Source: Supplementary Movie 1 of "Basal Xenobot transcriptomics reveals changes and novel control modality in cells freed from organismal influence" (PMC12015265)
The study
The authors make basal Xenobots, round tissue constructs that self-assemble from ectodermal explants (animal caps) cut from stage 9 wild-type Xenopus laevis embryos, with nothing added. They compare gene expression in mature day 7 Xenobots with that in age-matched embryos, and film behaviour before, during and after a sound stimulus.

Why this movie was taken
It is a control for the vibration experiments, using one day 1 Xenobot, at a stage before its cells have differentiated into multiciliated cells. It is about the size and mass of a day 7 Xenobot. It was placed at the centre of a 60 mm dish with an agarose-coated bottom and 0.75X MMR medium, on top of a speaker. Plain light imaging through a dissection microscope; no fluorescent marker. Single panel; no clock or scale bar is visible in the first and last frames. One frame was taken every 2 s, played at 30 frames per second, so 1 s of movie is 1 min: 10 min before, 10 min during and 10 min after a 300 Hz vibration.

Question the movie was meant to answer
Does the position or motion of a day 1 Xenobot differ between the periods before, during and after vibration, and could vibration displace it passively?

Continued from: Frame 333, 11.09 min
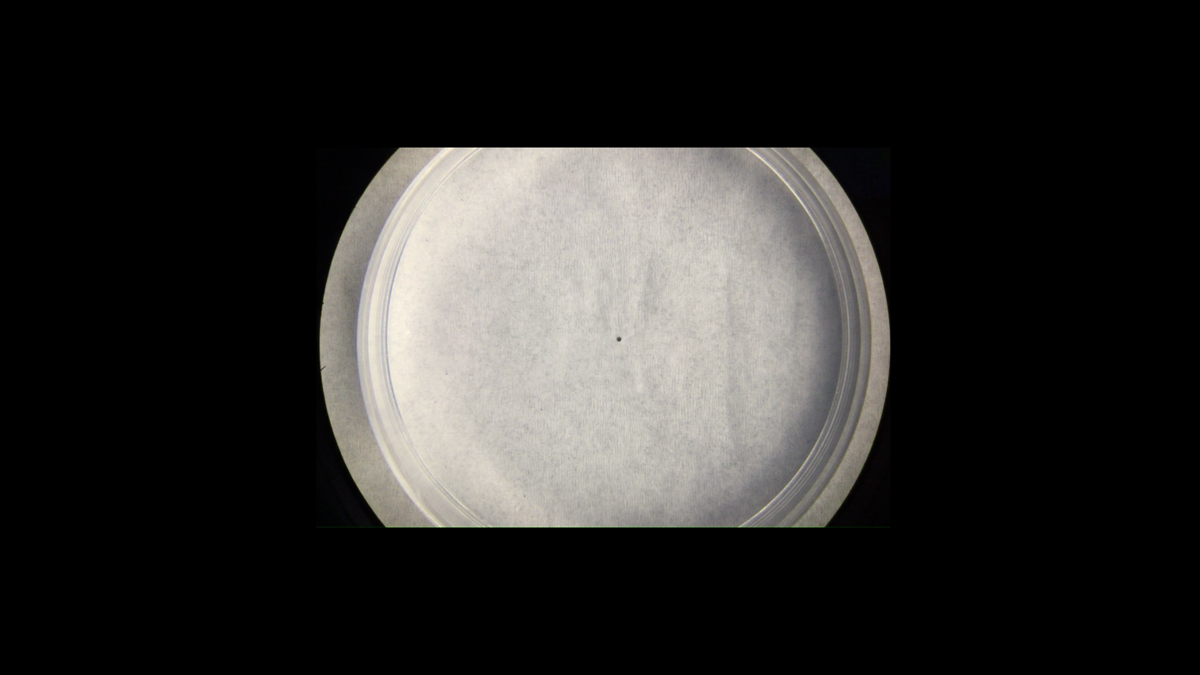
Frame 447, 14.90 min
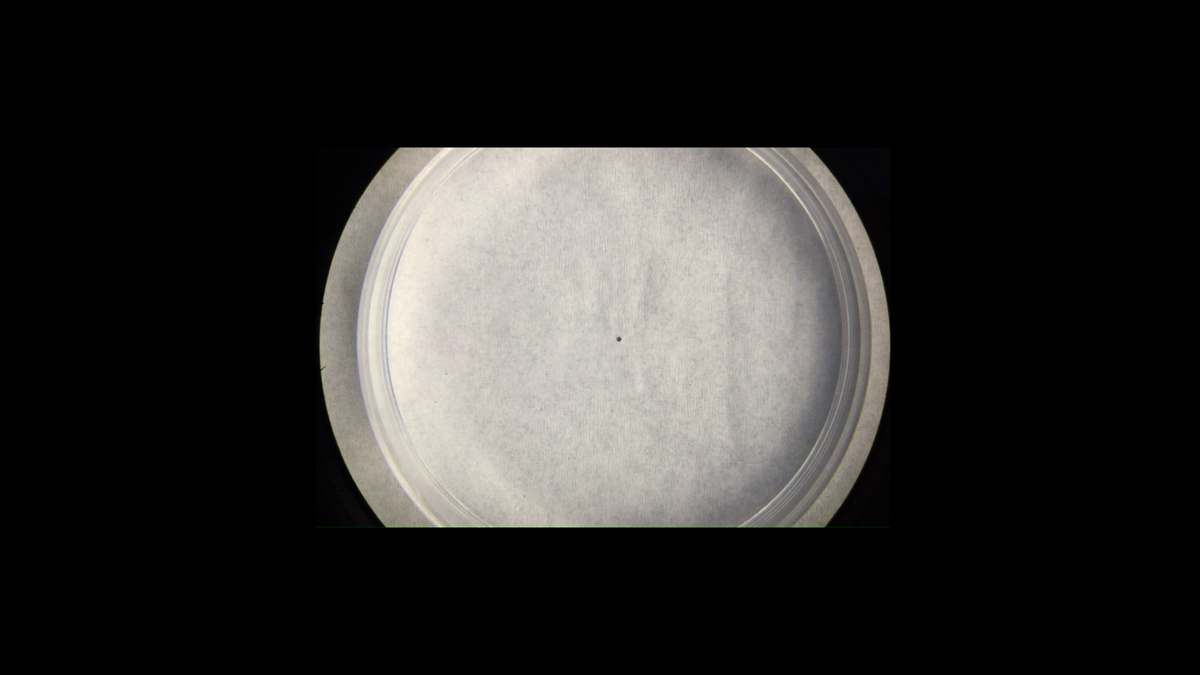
The Xenobot is still not carried along almost halfway through the 300 Hz vibration: the ectodermal ball keeps its place over these 3.8 min. The paler fringe on one side persists, so the vibration has clearly continued. Nearly five minutes of stimulus (about 88,000 cycles) have shifted the ball by no more than about 0.02 mm, which limits any net drift to roughly 4 micrometres per minute, or about 0.2 nanometres per cycle. Streaming in a few millimetres of medium should settle within about a minute, so a flow strong enough to move this tissue would probably have shown itself by now.

The ball sheds no visible pieces and does not flatten, so the vibration does not visibly disrupt its cohesion, although the blur hides small changes of outline.

This makes passive transport a weaker explanation for any change of motion in mature Xenobots of similar mass. One limit is that a ciliated Xenobot may touch the agarose less firmly, and so be easier to move.

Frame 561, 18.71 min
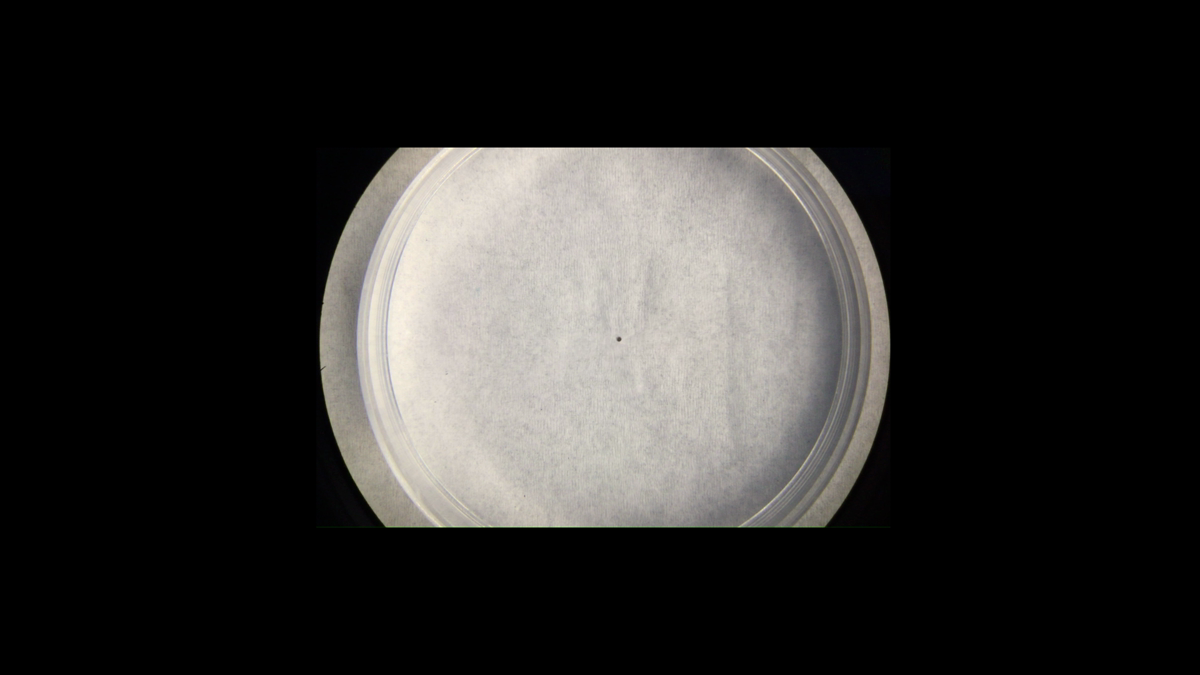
The Xenobot does not travel late in the 300 Hz vibration: the ectodermal ball keeps its place over these 3.8 min, and its one-sided fringe shows that the stimulus is still acting. After 8.7 min (about 157,000 cycles) its position has changed by no more than about 0.02 mm, a net drift below roughly 2 to 3 micrometres per minute. The tissue therefore moves no more than in the quiet baseline, when it crept about 23 micrometres, and vibration did not restart that creep.

The tissue also shows no visible delayed response. Actomyosin contraction, which in other embryonic epithelia can follow mechanical stimulation within minutes, would have had time to act, but the ball shows no obvious change in size or shape. While the blur lasts, small changes in outline cannot be judged, so modest contraction or calcium signalling cannot be excluded.

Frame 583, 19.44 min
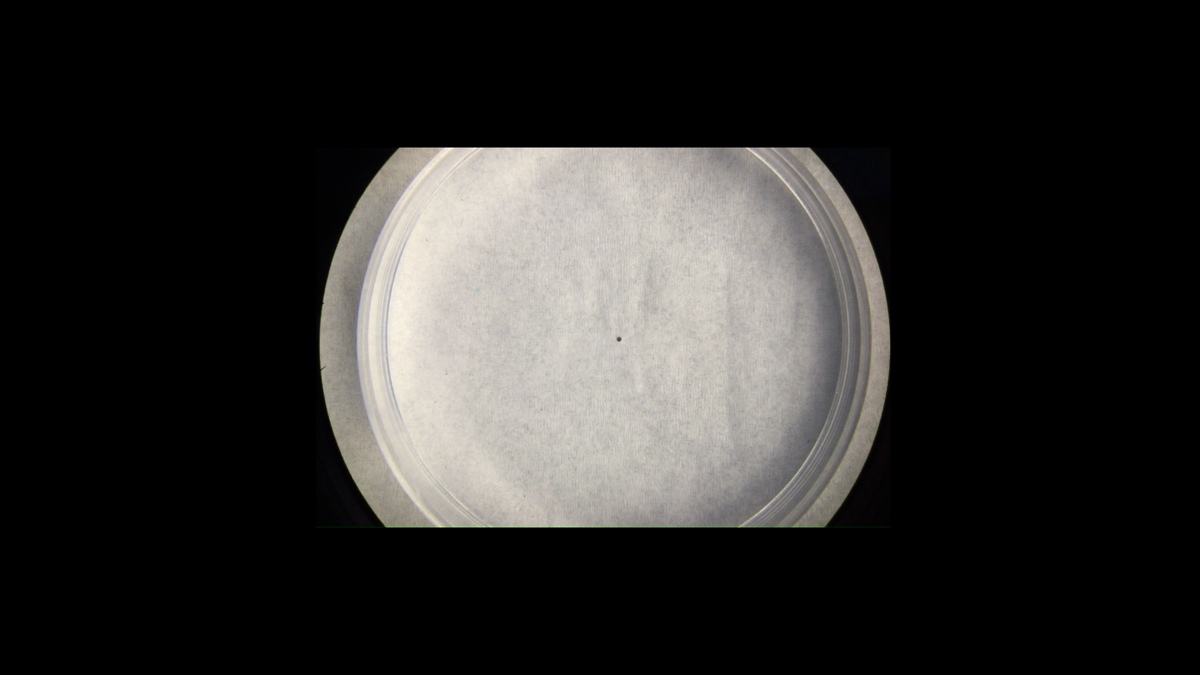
The Xenobot did not visibly change over these 44 s: the ectodermal ball stays at its place with the same one-sided fringe, so the vibration is still running. About 9.4 min of 300 Hz vibration (some 170,000 cycles) have shifted it by no more than about 0.02 mm, roughly 2 micrometres per minute. Neither passive transport nor any self-driven travel is visible late in the stimulus, as expected of tissue without working cilia.

The vibration is due to end in about half a minute. A body this small has almost no inertia against the viscosity of the medium, so it should not coast once shaking stops, and any leftover flow should die away within tens of seconds. The fringe should vanish at once if it comes from the vibration. A lasting shift at the switch-off would therefore probably mean a jolt to the dish or a loss of grip on the agarose, whereas later sustained travel would need another cause.

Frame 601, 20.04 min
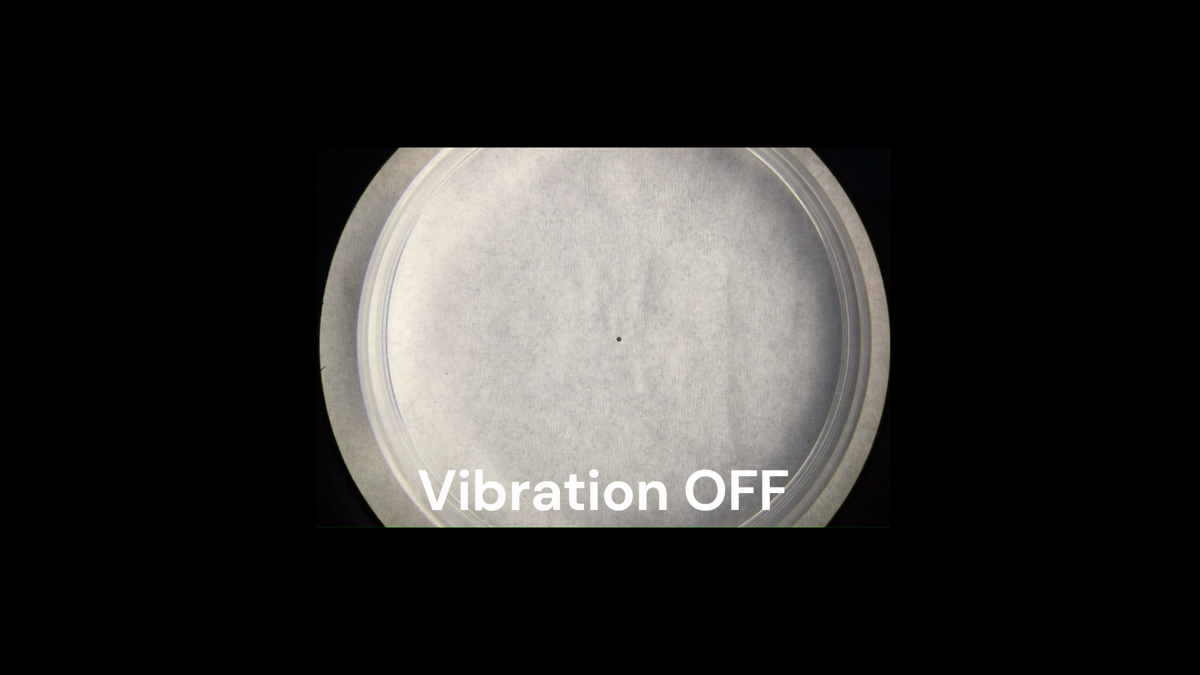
The Xenobot regains a sharp, round outline the moment the 300 Hz stimulus ends: the paler fringe on one side is present up to the last seconds of vibration and gone as the "Vibration OFF" caption appears, and detail in the dish around it begins to sharpen too. This instant reversal shows that the fringe came from the vibration and was not a change in the tissue. Because it lasted from switch-on to switch-off, it also shows that the speaker ran for the whole ten minutes.

The ball lies where it rested before the stimulus, to within a few micrometres, so about 180,000 cycles left no lasting displacement. Its visible area and darkness also match those before vibration, which argues against lasting contraction, swelling or loss of tissue.

The tissue shows no slip at switch-off, so its contact with the agarose was probably not disturbed. For this one construct, neither passive transport nor a locomotor response is detectable during vibration. A delayed effect on the cells could still act, although without working cilia it would have no obvious way to produce travel.

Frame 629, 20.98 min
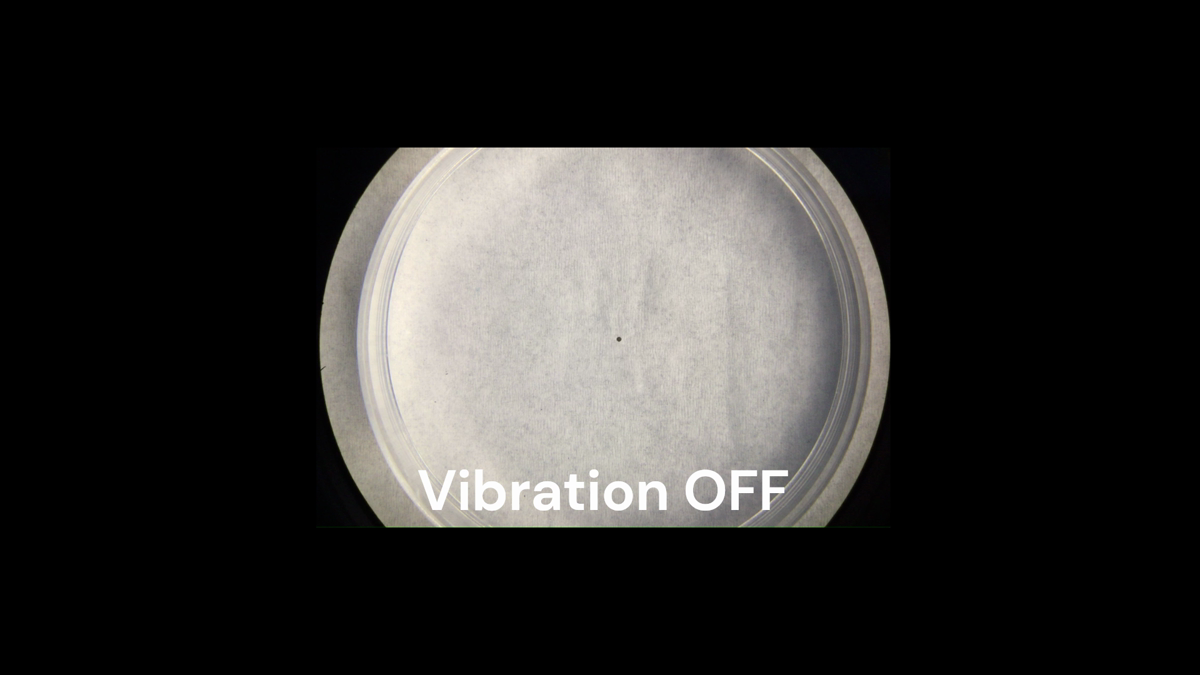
The Xenobot stays at rest through the first minute after the 300 Hz stimulus, with the ectodermal ball at its resting place and its outline sharp and compact again. Any leftover flow in the medium should have died away by now, so neither the switch-off nor the settling of the fluid carried the tissue. It shifts by no more than about a hundredth of a millimetre over this minute, so neither starting nor stopping the vibration sets it travelling.

The tissue also shows no early rebound of activity, such as a release from some inhibition during shaking. That is expected if its cells have no working cilia, since there would be no swimming to suppress or restore. A slower response inside the cells, such as calcium signalling or altered gene expression, would be invisible here. Nine minutes of the after-period remain to test for delayed travel.

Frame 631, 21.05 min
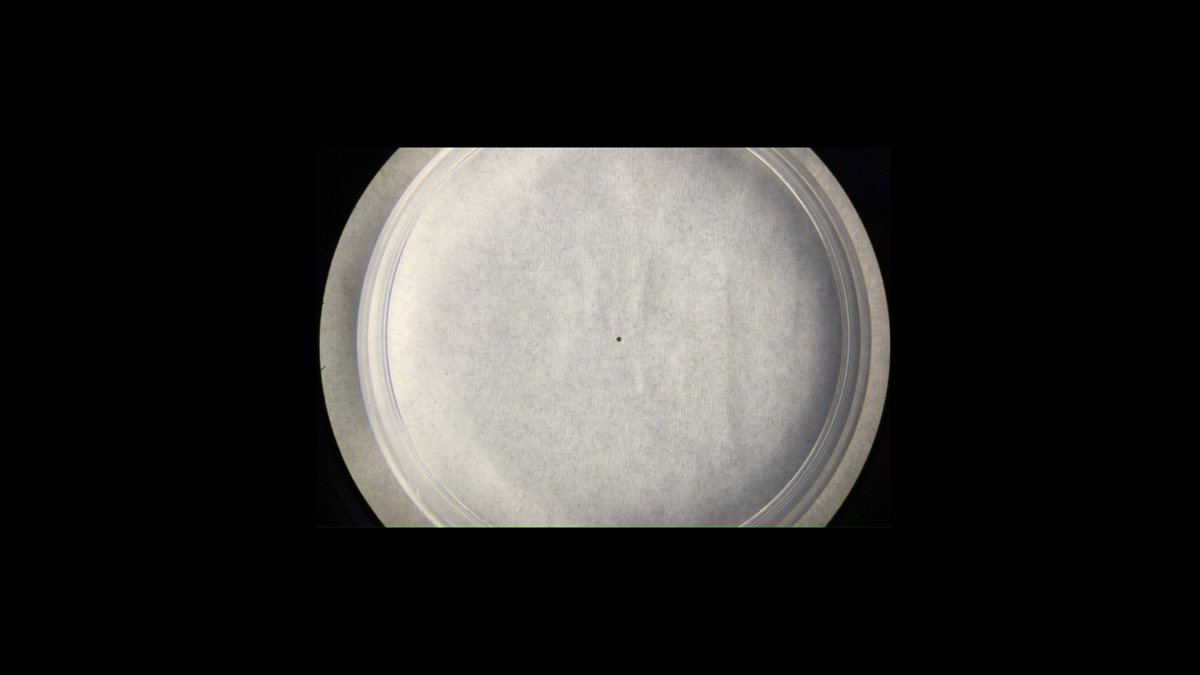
The Xenobot did not visibly change over these 4 s: the ectodermal ball keeps its place and compact, sharp outline as the "Vibration OFF" caption disappears. The caption lasted about a minute of recording, as the "ON" label did, so its removal marks no new event and the tissue is simply in its quiet after-period.

The ciliated day 7 Xenobot of the same study, swimming at about 25 micrometres per second after vibration, would have moved about 0.1 mm here, whereas this ball stays within about a hundredth of a millimetre. The tissue therefore shows no swimming a minute after the stimulus, as expected without working cilia, although slower motion or turning in place would be missed. This short interval adds little to the first minute after switch-off; a delayed or slow effect of vibration can only be judged over the remaining nine minutes.

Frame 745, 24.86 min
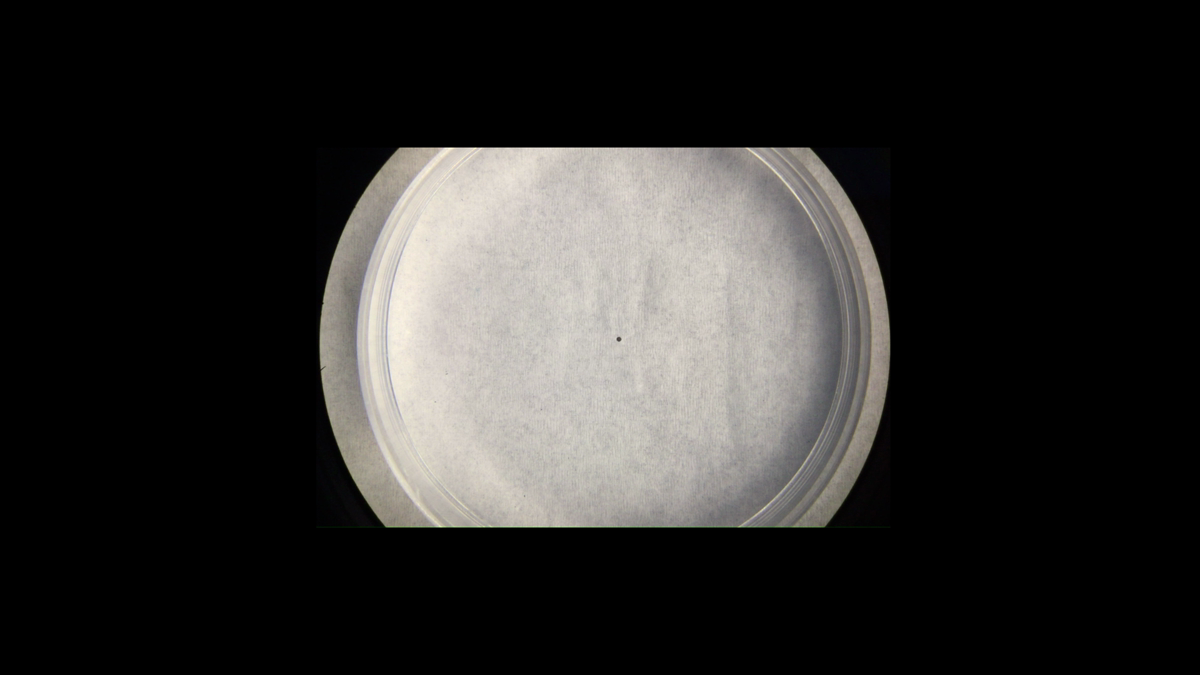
The Xenobot remains at rest almost five minutes after the 300 Hz stimulus, with the ectodermal ball at its baseline place and keeping its compact outline at every moment sampled. Net drift since switch-off is below about 20 micrometres per minute, the same limit as over the first five minutes of vibration, so matched stretches during and after the stimulus do not detectably differ.

The tissue therefore shows no delayed travel so far. Vibration could hardly have given it a means to swim in this time: in Xenopus epidermis, multiciliated cells take hours to specify, move into the surface layer and build their cilia. A signal triggered by shaking, such as a calcium rise, could act within minutes, but it would have no cilia to drive and would go unseen here. The stillness thus reflects what the tissue can do, and does not show whether its cells sensed the vibration.

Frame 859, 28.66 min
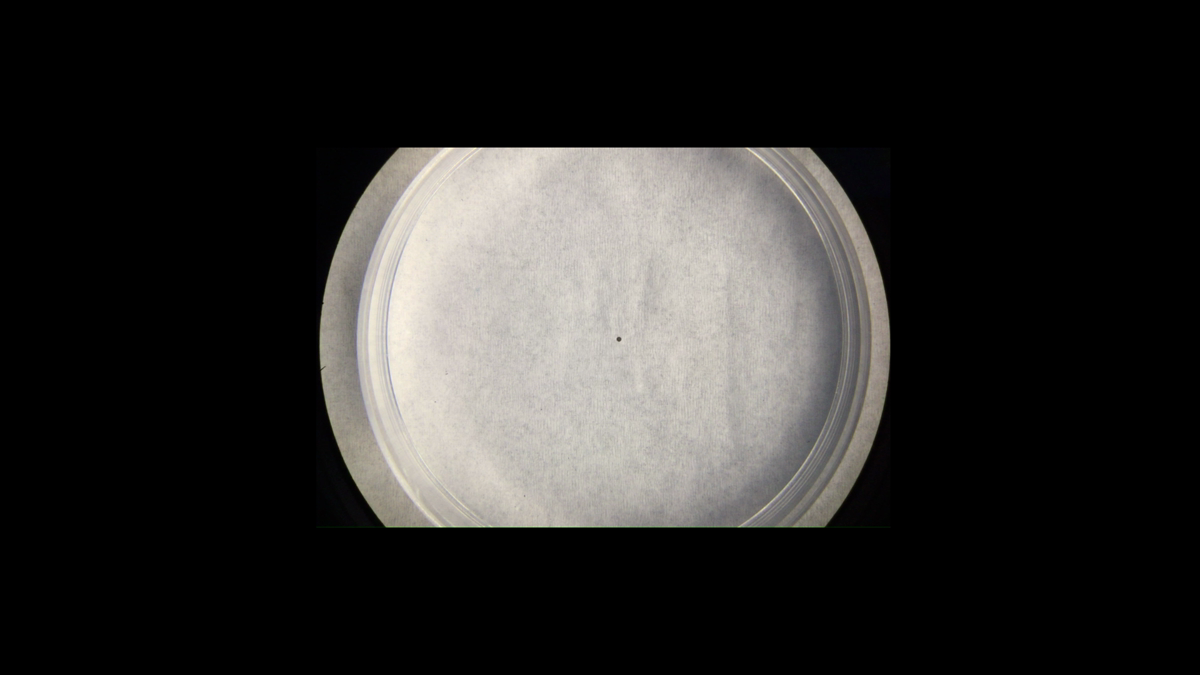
The Xenobot did not visibly change over these 3.8 min: the ectodermal ball holds its place and compact outline. Nearly 8.7 min after the 300 Hz stimulus, its position since switch-off has stayed within about a hundredth of a millimetre, a net drift below roughly 2 micrometres per minute. The only measurable net shift so far was the creep of about 23 micrometres before the stimulus; neither the vibration nor its end has added to it. No period shows swimming, as expected of tissue without working cilia.

The early creep hints that the ball was not rigidly glued to the dish, but it is too small to show how freely it can slide, and it may have been a slight roll about its contact point. If the ball was partly stuck to the agarose, it would resist passive transport for a reason that need not apply to a swimming day 7 Xenobot of equal mass. Only a nudge or a known flow would test this. The intact outline at least argues against gross disintegration, since dying animal cap tissue commonly sheds cells.

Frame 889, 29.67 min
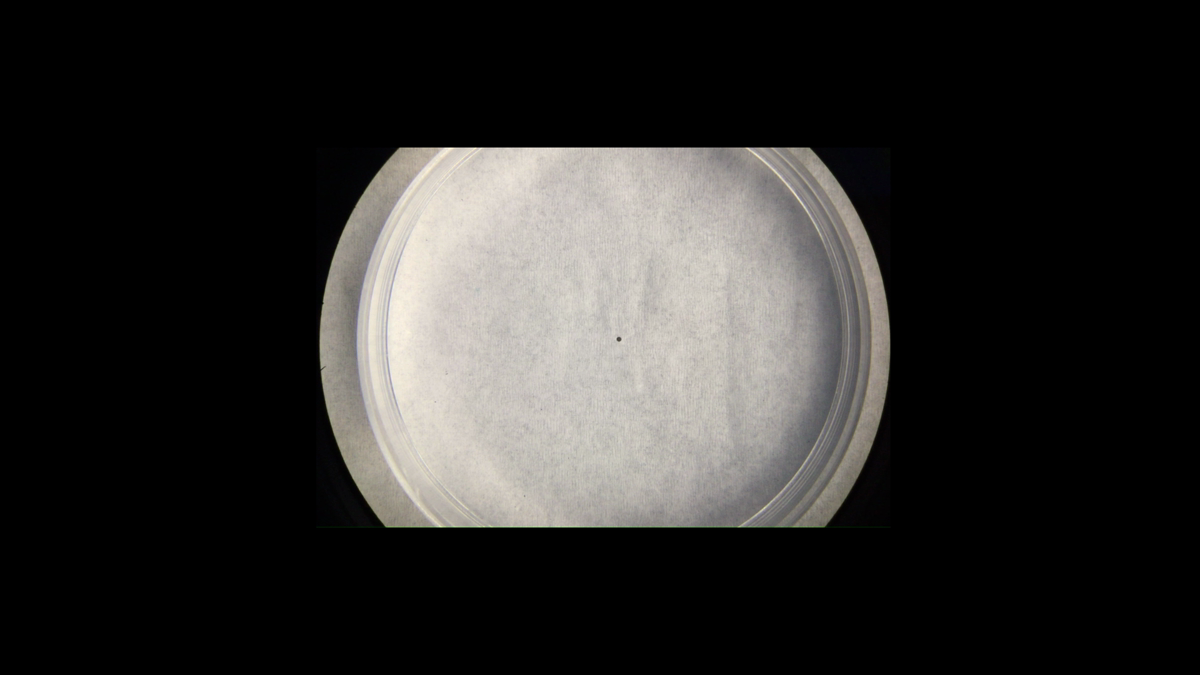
The Xenobot did not visibly change over this last minute: the ectodermal ball keeps its place and compact outline. About 9.6 min after the 300 Hz stimulus, its position since switch-off is unchanged to within about a hundredth of a millimetre, so no delayed travel has appeared.

Over nearly 30 min the ball's net shift is about 25 micrometres, less than a twentieth of its diameter, and nearly all of it arose as slow creep in the first eight minutes of the quiet baseline. That timing argues against steady crawling by the cells, which should have continued, and fits passive settling or a slight roll on the agarose. Its width, about 0.55 mm, is also the same after vibration as before to within a few per cent.

For this one construct, at this frequency and speaker setting, vibration does not visibly carry a body of mature size and mass. A change of motion in day 7 Xenobots would therefore more probably involve their cilia, although that needs testing in them directly.

